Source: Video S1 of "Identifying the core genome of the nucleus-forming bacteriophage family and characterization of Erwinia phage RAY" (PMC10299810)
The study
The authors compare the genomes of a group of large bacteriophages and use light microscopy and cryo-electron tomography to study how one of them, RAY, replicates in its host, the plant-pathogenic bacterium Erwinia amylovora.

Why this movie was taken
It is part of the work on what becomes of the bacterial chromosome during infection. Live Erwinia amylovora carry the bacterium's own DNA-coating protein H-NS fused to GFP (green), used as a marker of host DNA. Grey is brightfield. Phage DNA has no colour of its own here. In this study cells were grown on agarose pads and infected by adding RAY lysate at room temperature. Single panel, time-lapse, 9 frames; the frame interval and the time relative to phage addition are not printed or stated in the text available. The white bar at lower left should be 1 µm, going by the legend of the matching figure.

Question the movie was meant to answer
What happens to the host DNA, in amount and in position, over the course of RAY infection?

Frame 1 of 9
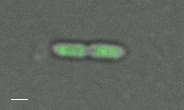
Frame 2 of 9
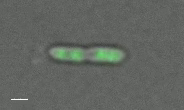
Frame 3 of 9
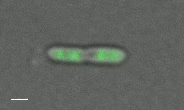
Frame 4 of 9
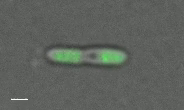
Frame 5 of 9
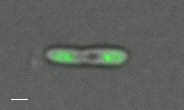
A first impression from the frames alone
A deep division constriction relaxes during apparent infection instead of closing. Seen: the pair starts with a clear waist. From about frame 4 the waist becomes shallow, and by frames 7-9 the outline is almost a continuous rod; the earlier notes measured about 0.54 to 0.73 µm in width at the waist. Known: an advanced constriction with segregated nucleoids normally goes on to separate. Inference: infection may disable the division machinery (FtsZ or septal wall synthesis) after it has assembled, while side-wall synthesis or turgor reopens the furrow. Reversal of an existing furrow is a stronger effect than simply failing to start division. One pair, with no uninfected control.

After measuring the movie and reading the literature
One infected bacterium's half-formed waist widens again
In the single filmed bacterium (1 of 1) after addition of phage RAY, a waist that had begun to pinch in became shallower instead of closing while the cell grew longer, but with no uninfected control the film cannot show that the phage caused it.

The tests that would assign a cause cannot be run on these files: there is no uninfected constricted cell, no second infected one, and no membrane, FtsZ or wall marker over time. What follows concerns 1 of 1 cell.

A rod bacterium that has begun to pinch in two normally finishes. This Erwinia cell, with two nucleoids and a clear waist, does not. In the red channel, free of GFP, the neck widens from 0.54 to 0.76 µm, with pixel noise of about 0.01 µm. The first reader's numbers hold.

Part of this is general widening. At the background crossing the neck gains 41% and the flanks 14-17%; halo to halo the neck gains 24% and the flanks 11-13%. Both measures agree that the waist becomes relatively shallower, but not by how much. The largest step falls between frames 1 and 2, where the cell also moves; without frame 1 the neck still gains 25% against 10-12%. Blurring frame 1 does not imitate the change, but contrast rises slightly over the movie, and defocus and tilt were not simulated. A shoulder remains, and a crude simulation suggests the furrow began at about half the cell's diameter, so 'deep' overstates it.

Fig. 3D labels the series 20 to 100 minutes after infection. The cell lengthens from 4.35 to 5.09 µm without dividing. Widening has begun before a dark compartment can be seen, and the compartment lies to the right of the waist, so wedging is unlikely to be the main cause. By the halo measure, however, almost half the gain comes later. The host DNA marker withdraws from the waist on both sides, which fits one shared cytoplasm but not only that.

The best reading is a division halted part-way, its furrow partly flattened as the wall grew. Whether infection did this is open: expression of H-NS-GFP, light or cooling could do the same. An attack on FtsZ is conjecture. Printed infected cells show no deep septum, but some have notches, and they were not counted. The other movie cannot test it.

The paper prints the change in Fig. 3D without remark, and I found no passage on division. The nearest result is T5, whose Hdi protein removes FtsZ rings within ten minutes of infection; T7 and lambda have division blockers too. Not found was a furrow widening again during infection. This is at most a new case of a known kind. Many constricted cells, with and without phage, followed with a membrane dye, would settle it.

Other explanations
Probabilities overlap.
1. Focus, blur or tilt: blur alone is rejected (ratio 0.71 to 0.73); contrast does change and the cell moves between frames 1 and 2; defocus and tilt not simulated. 12%.
2. General widening by turgor or a softened envelope in a division-arrested cell: flanks widen 11-17%, the neck 24-41%. Contributes; insufficient alone. 25% as the main driver.
3. Phage compartment pushes the neck open: it is 0.6-0.8 µm to the right and the widening begins before it is visible, but by the halo measure 45% of the gain comes after frame 5, when it is growing. 15% as the main driver.
4. Closed septum and two cells, with the outer groove filling in: no membrane stain in the movie; withdrawal of the left nucleoid favours shared cytoplasm, but both sisters could be infected. 15%.
5. Not due to infection (H-NS-GFP expression, phototoxicity, shift from 30 °C to room temperature, growth arrest): no uninfected control. 35%.

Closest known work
Nearest, PMC10714956 (opened): T5 Hdi removes FtsZ rings from about 75% of E. coli within 10 min of infection; cells expressing Hdi elongate instead of dividing. Same: a phage setting in which division fails and cells elongate. Differs: ring loss and controls are shown there; widening of an existing furrow is not described in the passages read; other phage and host. Left as new: only the partial reopening of a furrow in one RAY-treated Erwinia cell.
PMC9372555 (opened in part): T7 and K1F mislocalise FtsZ, filaments form; no furrow reversal in passages read.
PMC3961180 (opened in part): lambda Kil blocks FtsZ rings; no reversal in passages read.
PMC10328376 (opened in part): division blocked by drugs or SulA during phiKZ infection, not shown to be by phage.
PMC12908238, PMC11797060 (opened by keyword): no passage on host division block or furrow reversal.
PMC13423816, PMC11897509, PMC13650114 (abstract in search only): other phage division inhibitors.
PMC10299810 (source, opened).

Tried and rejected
First width script: length wrong in frames 5 and 9 because debris joined the mask. Second crashed. Third used; frame 9 arms (1.53/3.56 µm) and right nucleoid span, and frame 1 right inner edge, are unreliable and not used. Blur as the cause: rejected. 'Deep' or nearly finished division: rejected. Compartment wedging: disfavoured, not excluded. Unequal arm growth (right +23%, left +10%, frames 1-8): not claimed, since neck position is uncertain by about 0.1 µm. 'Most of the opening precedes the compartment': withdrawn, because the two measures disagree.

